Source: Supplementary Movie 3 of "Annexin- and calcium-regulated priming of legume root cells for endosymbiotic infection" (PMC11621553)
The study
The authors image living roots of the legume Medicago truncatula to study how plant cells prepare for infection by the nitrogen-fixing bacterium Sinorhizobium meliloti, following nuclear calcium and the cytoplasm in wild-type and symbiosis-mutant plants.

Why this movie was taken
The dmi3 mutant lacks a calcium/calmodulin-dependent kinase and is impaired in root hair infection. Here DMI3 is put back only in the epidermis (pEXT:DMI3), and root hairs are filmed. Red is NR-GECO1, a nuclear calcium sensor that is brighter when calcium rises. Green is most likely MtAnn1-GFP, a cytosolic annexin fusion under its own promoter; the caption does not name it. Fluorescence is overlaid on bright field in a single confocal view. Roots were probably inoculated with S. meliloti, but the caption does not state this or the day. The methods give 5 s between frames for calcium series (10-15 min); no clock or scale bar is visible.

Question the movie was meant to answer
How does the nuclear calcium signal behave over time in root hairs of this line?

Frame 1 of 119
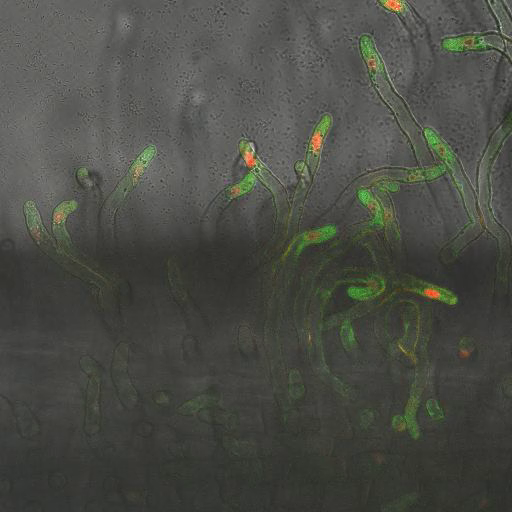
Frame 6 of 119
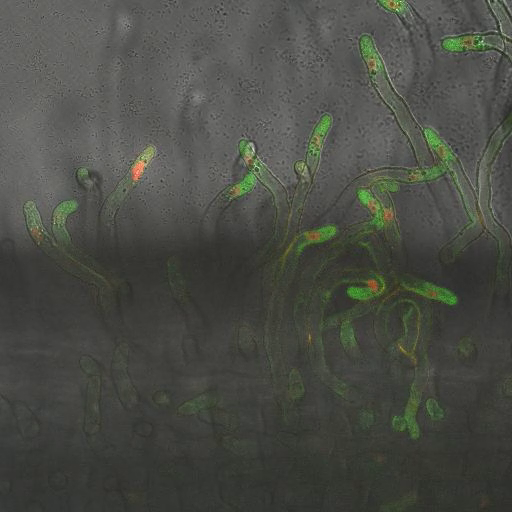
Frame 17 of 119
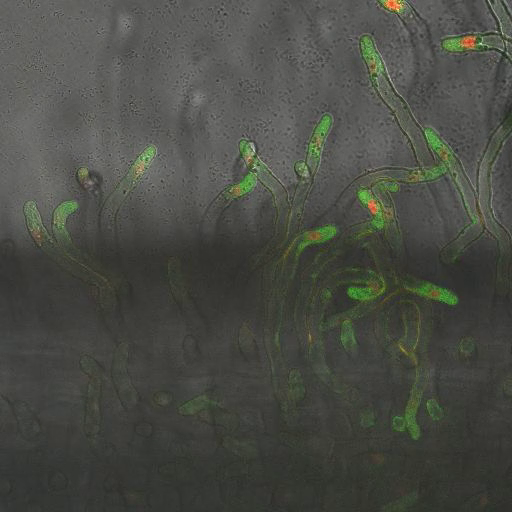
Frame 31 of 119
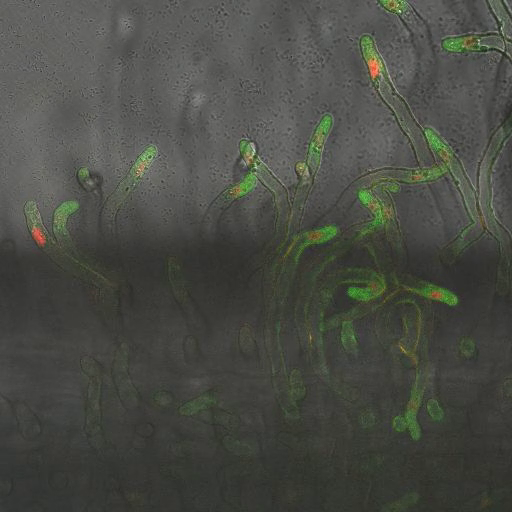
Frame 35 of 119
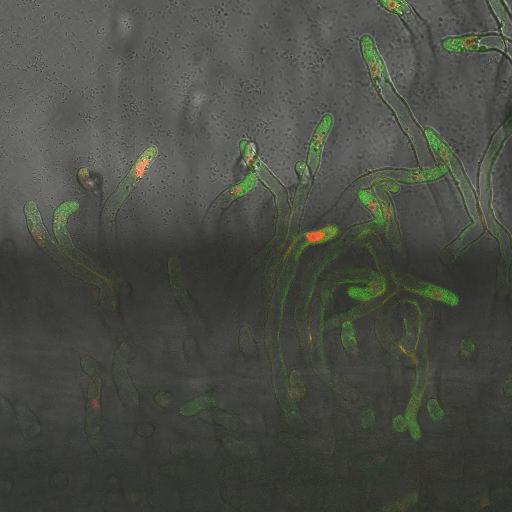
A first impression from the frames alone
One nucleus slows step by step, falls silent, then restarts at its original fast pace. Recorded peaks of this nucleus are at about frames 1, 7, 14, 22, 33, 44, 68, 78, 85, 92, 99 and 117. The intervals run 6, 7, 8, 11, 11, 24, then 10, 7, 7, 7, 18. This looks less like random jitter than like a bout with spike-frequency adaptation: intervals lengthen, a long pause follows, and the fast pace returns. Peaks at frames 68 and 117 are full strength, so the pause is not exhaustion of the sensor or the store. Inference: a slow process over minutes (store refilling, channel inactivation, or fluctuating receptor input) may gate the fast envelope oscillator. The earlier notes treated the pauses and the interval variation as separate jitter. It is one cell and fewer than two full bouts, so chance ordering is possible.

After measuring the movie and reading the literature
One root-hair nucleus slows, pauses, speeds up again
In one root hair, calcium pulses in the nucleus came further and further apart, stopped for about two minutes and then gradually sped up again, but the claimed second pause was a missed pulse, and slow drifts in pulse spacing are already known for this type of signal.

What could not be tested comes first. Whether slow-pause-restart bouts recur needs recordings of an hour or more, and this line has one movie of about 10 min. The proposed causes (store refilling, channel inactivation, receptor input) need readouts that do not exist here.

What is seen: in 1 of 16 regularly spiking nuclei, intervals run 5.9, 7.0, 7.9, 11.1, 10.2 and 24.6 frames, then 9.8, 7.4, 6.6, 7.8, 7.5 and 9.9. The silence is genuine: the nucleus is visible, the baseline flat, and nothing nears spike height. The second pause is not: a full spike at frame 107 was missed. The restart is gradual.

Is the order more than chance? In this cell modestly (p about 0.03), but it was picked for its ramp, and one of 16 shuffled cells would show as good a ramp 31% of the time. Over the 16 nuclei neighbouring intervals are positively correlated (+0.084 against -0.09, p = 0.003). The counts are less flattering: 11 of 16 lie above chance, 3 of 16 significantly, and without those three p = 0.079. In wild-type Movie 2 only 2 of 5 lie above chance. That test had 49-65% power, and the movies do not differ significantly (p = 0.10), so it neither confirms the effect nor shows a genotype difference.

The reader's adaptation-and-reset bout needs slowing and silence to belong together. They come apart: M1 falls silent without slowing, TR slows without falling silent, and slowing and speeding around the longest interval show no detectable asymmetry. A published depletion model gives anticorrelated stationary intervals, the opposite sign. This is inference from an animal model, not a measurement of stores. I also tested skipped beats: both pauses are near three mean intervals, but 2.46 and 2.28 times their neighbours, so I dropped it. One low-rate nucleus left out of the statistics was silent for 57 frames, so long silences are not special to the chosen hair.

The paper says only that this line spikes, and Supplementary Fig. 9 gives no calcium trace of it. Its Fig. 2c plots a sunn root hair with an uneven gap. The nearest known result reports that under Nod factor in Medicago long waiting times mostly follow long ones; another study found one trace uncorrelated. The best reading is private, weakly correlated wandering of spike rate, already known in kind. What remains new is a single unrepeated run in a single cell.

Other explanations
1. Independent intervals in chance order: about 20%. FOR: any-cell ramp p = 0.31; 13 of 16 cells not significant alone; no effect in Movie 2. AGAINST: pooled p = 0.003.

2. Adaptation or store depletion, then reset (first reader): about 5%. FOR: ramp before the pause in this cell. AGAINST: 1 of 2 long pauses has a ramp (M1's follows 9.3 and 11.7); recovery is gradual; the second bout leads to no pause; the spike after the rest is not larger (110 against 82-126 before it). A published depletion model predicts negative correlation of neighbouring stationary intervals (PMC10754692); the pooled sign is positive. Not a decisive test: that model is of animal IP3 signalling, and an onset transient would also lengthen intervals. Store content and channel state were not imaged.

3. Skipped beats of a running clock: about 3%. FOR: two pauses near 3 times the mean (2.97, 2.91). AGAINST: relative to the intervals on either side they are 2.46 and 2.28, relative to the median 3.16 and 2.85, so no whole-number multiple survives a change of reference.

4. Artefact: under 3% for the main pause (nucleus visible, baseline flat, frames unique). The claimed second pause is wholly explained by an omitted peak.

5. Whole-root drift: no common modulation detected.

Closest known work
Nearest: PMC3880239 (opened; CaSA, M. truncatula root epidermis). Reports that under Nod factor "long waiting times are in most cases followed by long waiting times" (positive autocorrelation), and the reverse under CO4. SAME: the serial dependence measured here. DIFFERENT: purified signals, FRET sensor, no slow-pause-restart run, not this line. What is left as new: one unreplicated run in one cell.

PMC2722092 (opened): Nod factor spiking, 9 cells for at least 60 min at 5 s; irregularity treated as chaotic or stochastic. SAME: irregular intervals. DIFFERENT: one experimental trace shows uncorrelated successive intervals, which goes against serial dependence; no bouts.

PMC10754692 (opened): HEK cells; intervals lengthen after stimulation, modelled by store depletion, and some positive correlations remain unexplained. SAME: gradual lengthening as a kind. DIFFERENT: animal system, onset transient.

PMC6539980 (opened): review, infrequent and irregular spiking switches with infection stage. PMC5835324 and PMC11839481, both opened: GECO sensors; DMI1 as pacemaker of frequency. No interval-order analysis in passages read.

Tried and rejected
Skipped-beat reading of the pauses, offered in my first draft: ratios are not whole numbers against neighbours or median. Genotype difference: pauses 2 of 16 against 0 of 5, Fisher p = 1.0; serial correlation difference p = 0.10. Duplicate or spliced frames: none seen. Focus loss in the pause: rejected; M1 also stays visible. Common drift: p = 0.97. Neighbour coupling: 13 pairs under 90 px, mean r = -0.02. Spike size rising with preceding interval: mean rho 0.19, p = 0.14, and -0.13 in this cell. Before/after asymmetry: p = 0.23. Lags 2 and 3: none. Movie 1 peaks are drift and weak bumps, not used; Movie 2 nuclei D and E fade after about frame 100 and were cut there. A check failed (syntax error) and was rerun as a check. Could not be run: hour-long recordings, a second movie of this line, or any store, channel or Nod factor readout.

